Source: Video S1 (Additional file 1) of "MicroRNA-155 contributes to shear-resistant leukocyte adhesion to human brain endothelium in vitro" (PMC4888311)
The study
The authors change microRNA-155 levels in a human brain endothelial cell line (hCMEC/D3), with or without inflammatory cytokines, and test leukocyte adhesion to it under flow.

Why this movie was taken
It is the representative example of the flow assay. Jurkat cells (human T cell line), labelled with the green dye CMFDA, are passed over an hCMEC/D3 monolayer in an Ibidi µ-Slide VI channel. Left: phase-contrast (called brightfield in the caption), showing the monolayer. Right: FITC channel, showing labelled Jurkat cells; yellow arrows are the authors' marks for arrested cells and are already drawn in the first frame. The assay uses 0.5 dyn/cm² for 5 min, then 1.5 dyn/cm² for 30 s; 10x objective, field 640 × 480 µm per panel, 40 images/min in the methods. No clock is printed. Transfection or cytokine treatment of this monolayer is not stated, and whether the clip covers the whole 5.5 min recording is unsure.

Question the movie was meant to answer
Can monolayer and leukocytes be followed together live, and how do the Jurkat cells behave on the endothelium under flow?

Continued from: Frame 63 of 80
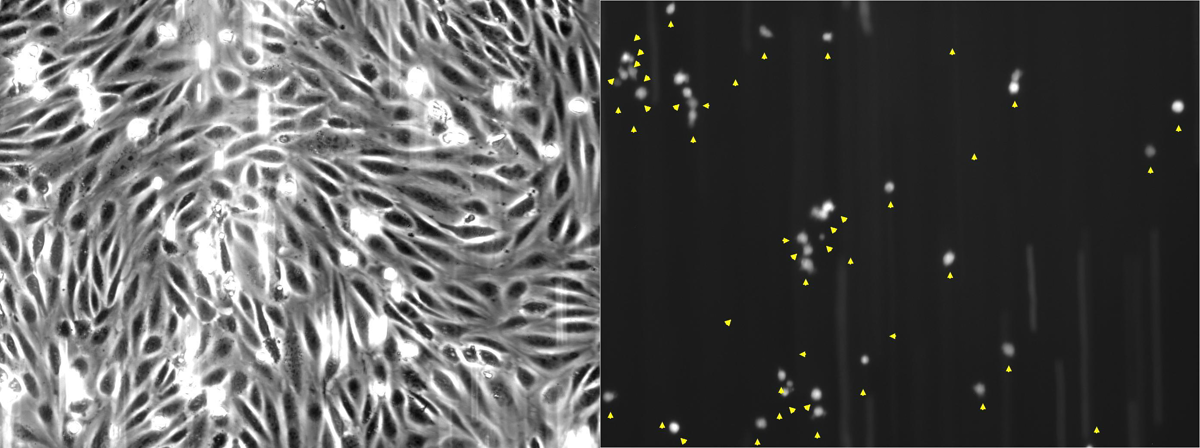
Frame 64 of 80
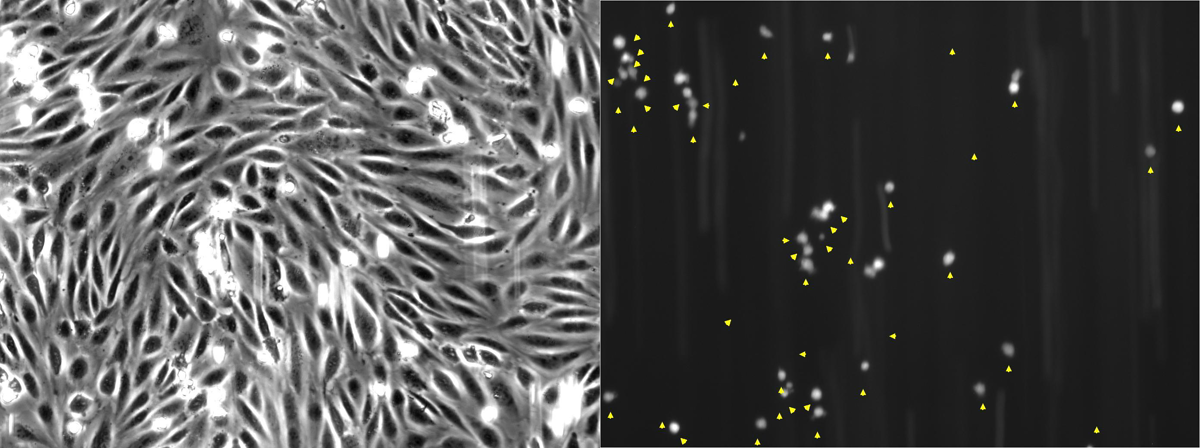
The endothelium is gaining further contacts, but most are only one frame old and one older captive has begun to slip. The formerly braking Jurkat cell of the lower field, almost still for about ten frames, moves about 6 µm downstream in this step. Its bonds had balanced drag only provisionally.

The Jurkat clump upstream of the central captives stays put again and now appears in the lagging phase view, sitting over the refractile patch. Snagging on that damaged cell or debris remains plausible, without excluding integrin bonds.

A bright CMFDA-labelled doublet appears compact beside the central group, and a single cell appears at the upstream edge of the upper cluster. Both moved little during the exposure, but neither is yet proven.

Two short, bent streaks probably show slower cells near the wall. One begins just downstream of a captive, as if its cell had skirted it; the other ends brighter, consistent with braking. The nearby captives do not yield, and the sheet stays intact.

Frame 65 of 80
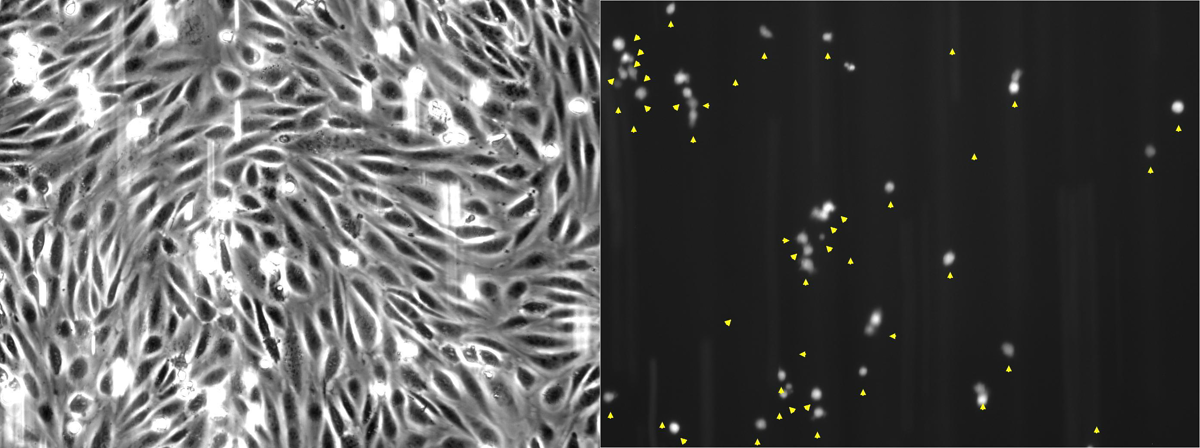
The endothelium is slowing Jurkat cells more readily than it stops them. The CMFDA-bright doublet beside the central group was not arrested: it slides about 55-60 µm downstream in one frame, keeping its shape and staying beside an arrow. It is far slower than the long streaks, so it is probably rolling or skipping along the wall, with bonds breaking about as fast as they form. Its phase image now sits where CMFDA showed it a frame ago, supporting a lag of roughly one frame.

In the upper field, the bent streak that brightened at its end gives way to a compact cell only about 10 µm further on, supporting the braking interpretation. The other bent streak leaves no captive, so that cell probably passed. In the lower field, a bright cell appears against a captive's downstream side, perhaps caught by it or sheltered in its wake.

The formerly braking single cell of the lower field slips another 6 µm, the second such step in a row, so an arrest that lasted about ten frames was still reversible. The clump and upstream newcomer hold, and the sheet stays intact.

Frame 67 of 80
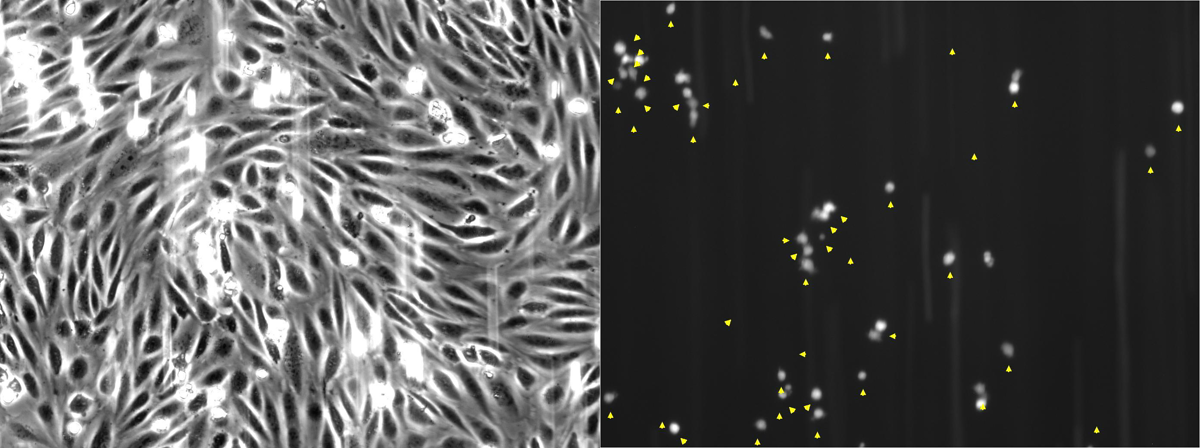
The Jurkat cells show that braking can end either in arrest or in release. The doublet that was sliding past the central group slips only about 9 µm more, swivels slightly, then moves no more than a micrometre or two beside its arrow. Its bonds have probably caught up with drag, with both cells perhaps sharing the load. The compact cell in the upper field fails instead: it is gone within one frame, leaving no captive nearby, so the braking I inferred was only a transient tether.

A new CMFDA-labelled cell or doublet stops abreast of a mid-field captive, with no arrow of its own, and creeps about 6 µm. Another bright cell appears within the upper upstream cluster beside arrows; it is too recent to call arrested.

The single cell beside the lower arrow creeps another 4 µm, then steadies, while the recent cell downstream of its captive slips about 5 µm but remains. The clump and older captives hold on an intact sheet, so failure is still confined to new contacts.

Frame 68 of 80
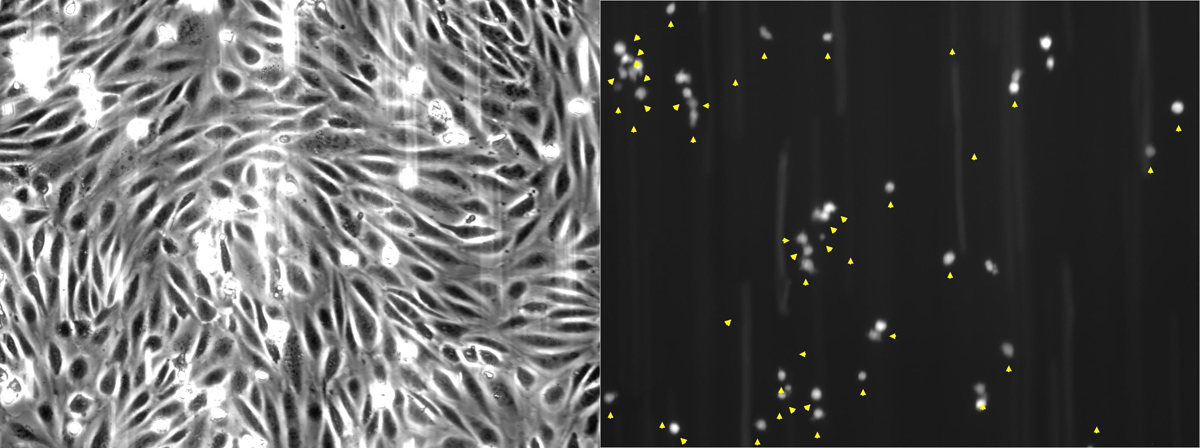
The endothelium keeps its established captives while its newest contacts are still being tested. The CMFDA-labelled Jurkat cell or doublet abreast of the mid-field captive slips another 9-10 µm downstream and swivels from upright to tilted. It is thus held but not arrested, probably pivoting as some bonds break under load and others form. Its phase image now appears where CMFDA showed it one frame earlier, again fitting a lag of about one frame.

Two bright, compact cells, close enough to be a loose pair, appear upstream of the upper-field captives with no arrow beside them. They moved little during this exposure, but similar contacts have failed, so they may be only briefly tethered.

The doublet that had slid past the central group stays put, strengthening the case for arrest. The newcomer in the upper upstream cluster seems to remain, perhaps a few micrometres downstream, though crowding makes its identity uncertain. Passing cells still streak close to captives without visibly dislodging them, and the sheet stays intact.

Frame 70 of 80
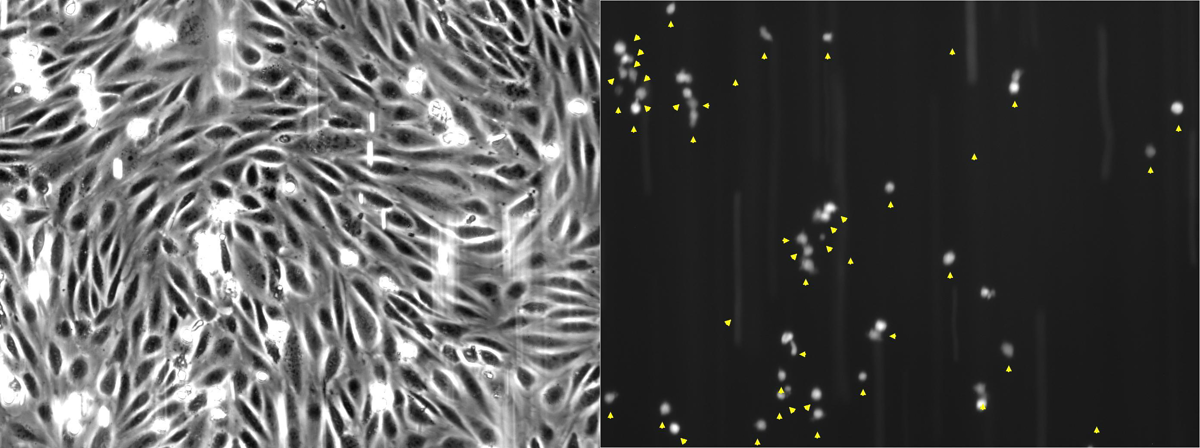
The Jurkat cells are again sorting into those that lose hold and those that brake to a near stop. The loose pair in the upper field is gone within one frame and leaves no captive, so it was only briefly tethered.

Two contacts slide, then nearly stop. The doublet abreast of the mid-field captive slips about 20 µm, then about 6 µm, swivelling as it goes, probably as bonds turn over under load. In the upper upstream cluster, a bright cell appears to travel about 40 µm past bound neighbours, then only about 4 µm, ending beside an arrow and a captive. If it is the same cell, my note that this newcomer had stayed was premature.

An elongated CMFDA-labelled doublet or small group stops at an unoccupied arrow above the lower cluster and shifts only about 2 µm in the next frame, so it is probably held. Another cell appears beside a captive in the far lower corner, still unproven. Established captives hold and the sheet stays intact.

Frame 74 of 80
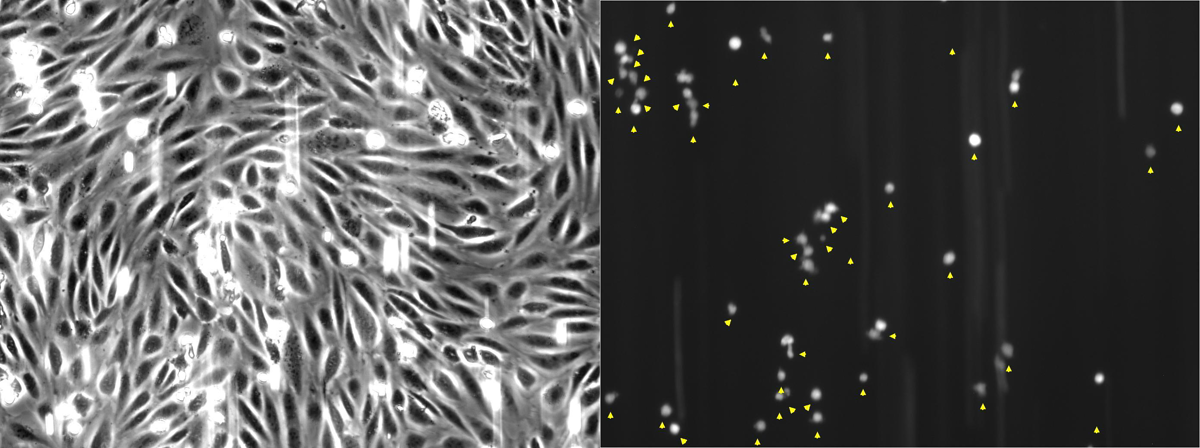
The Jurkat cells show that slowing down is not commitment, since two lingering contacts now fail while another cell arrests almost at once. The mid-field doublet creeps about 4 and then 7 µm, slides about 35 µm, meets a captive further downstream and by the end is smearing past its side. My "nearly stopped" was therefore only a pause, probably with bonds too few to survive the next rupture. The cell sheltered downstream of a lower-field captive slips about 14 µm and is gone, leaving the captive in place.

By contrast, a CMFDA-bright cell stops at an unoccupied mid-field arrow and does not measurably move for four views. Its phase image follows one frame later and also holds, so this is firm arrest, probably through many bonds formed quickly.

The elongated group and far-corner newcomer hold. A bright cell low in the field still slides about 50 µm toward an arrow, and two others have just appeared, unproven. Older captives and the sheet remain in place, so a general rise in shear need not explain the losses.

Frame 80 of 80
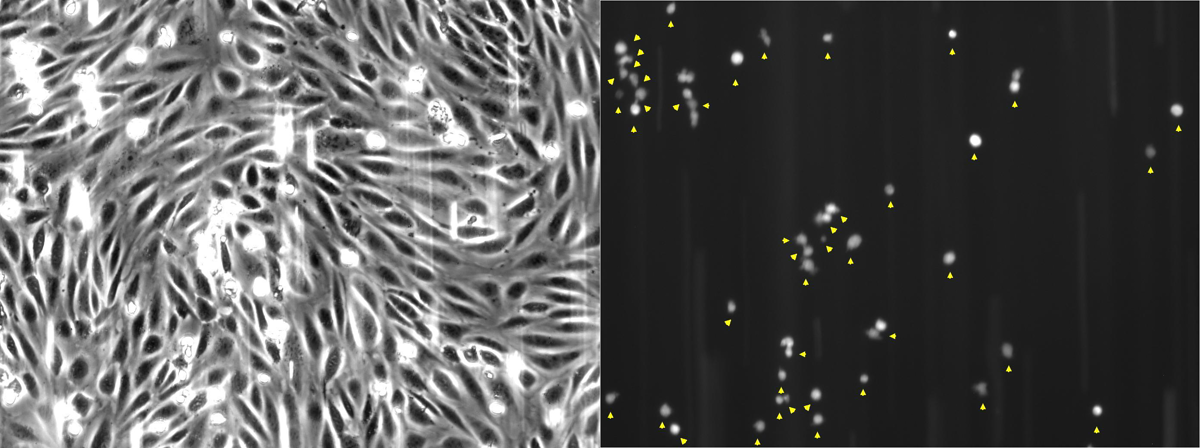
The endothelium completes its last captures. A CMFDA-labelled Jurkat cell stops beside the central group within one frame and holds for four views, with its phase image following one frame later. Another enters the upper field, slips about 24 µm and then holds. The lower slider travels about 10, then 15 µm before creeping a few micrometres per frame. Of the two unproven newcomers, the upper slips about 15 µm in all, while the other stays fixed beside its arrow. Bonds probably accumulated until they balanced drag, at different rates in different cells.

Capture still fails too: the smearing mid-field doublet has gone, leaving its neighbour in place, and a brighter, slower streak leaves no captive.

Nearly every arrow now has a cell, so the arrows probably mark the final captives and are not independent evidence of arrest.

The remaining captives stay on an intact sheet, although some have crept downstream since they stopped. This flow therefore tests mainly new contacts, with no visible sign of a shear step. One monolayer of unstated treatment cannot show what microRNA-155 does.

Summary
Jurkat cells carried over the hCMEC/D3 monolayer arrest when adhesive bonds form faster than drag breaks them. Elapsed time is uncertain. At 1.5 s per frame the clip would last 2 min, but two companion recordings of the same assay hold 214-218 frames, so these 80 frames are either an excerpt or more widely spaced (about 4 s apart if they span 5.5 min).

Three labelled cells were held at frame 19. Capture then accelerated: about 7 compact CMFDA signals at frame 39, 15 at frame 43, 28 at frame 57 and 45 at frame 80. Some stopped within one frame, others slid first, and several contacts failed. Arrest was not always final: a clump nearly stopped for about seven frames tore free (frames 47-54), a cell sheltered behind a captive left after about six (65-71), and a cell almost still for ten frames slipped about 20 µm before holding again. Most captives nevertheless stayed, creeping about 2 µm downstream by median. More T cells meeting ligand already present probably explains the rise; streaks were beaded and short just before the burst, so jerky flow may have helped.

The first phase image is the last one, wrapped to the start by the one-frame lag: it already shows bodies at all the final arrest sites, on a sheet shifted to its final position. It says nothing about the starting monolayer's loose cells.

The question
The movie answers this clearly for Jurkat behaviour and partly for joint imaging. CMFDA separates fast transit (streaks), slipping, transient tethering and arrest. Frames 39-43 show the capture burst, 53-57 arrest beside release of a clump, 64-67 a doublet sliding and then holding, and 70-74 release of a lingering doublet. Frame 80 shows the accumulated captives.

Phase confirms that the monolayer stays continuous and that captives lie on it, but its lag of slightly more than one frame and misplaced first image prevent exact frame-by-frame pairing. The arrows mark final captives, so they cannot independently verify arrest. No shear step is evident: streaks never suddenly stretch across the whole field, as they do in the last two frames of an unstimulated companion recording. That control has 4 arrows and a cytokine-stimulated control has dozens; the 45 here suggest, but do not prove, a stimulated monolayer. Neither the molecules involved nor the effect of microRNA-155 can be judged.

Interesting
1. Captives cluster, with newcomers often stopping beside bound cells (frames 53, 62, 80). After the earliest captures, counting clumps as single arrivals, 12 of 40 newcomers settled within 25 µm of an earlier captive, against 4 to 5 expected for random landing. Bound T cells may capture others or shelter them, or ligand may be locally rich. I am confident of the clustering, not its cause. Stain VCAM-1 and ICAM-1 at arrest sites, and block L-selectin or PSGL-1.

2. Commitment varies under the same nominal flow: one cell stops almost at once, while a clump (47-54) and the mid-field doublet (67-74) creep, pause and slide away. Integrin activity, local ligand or the greater drag on a clump could differ. I am confident of the behaviour, moderately of a bond-number explanation. Image faster, track single cells and clumps separately, and block VLA-4 or LFA-1.

3. Most isolated captives stay rounded, about 9-12 µm across, and drift passively downstream. One in the upper field differs: it creeps about 18 µm and lengthens from about 12 to 18 µm. It may be polarising, being stretched by drag, or be a doublet turning; 10x resolution cannot decide. The rest may lack a signal for polarisation, but confidence is low. Image longer at higher magnification, with and without endothelial CXCL12.

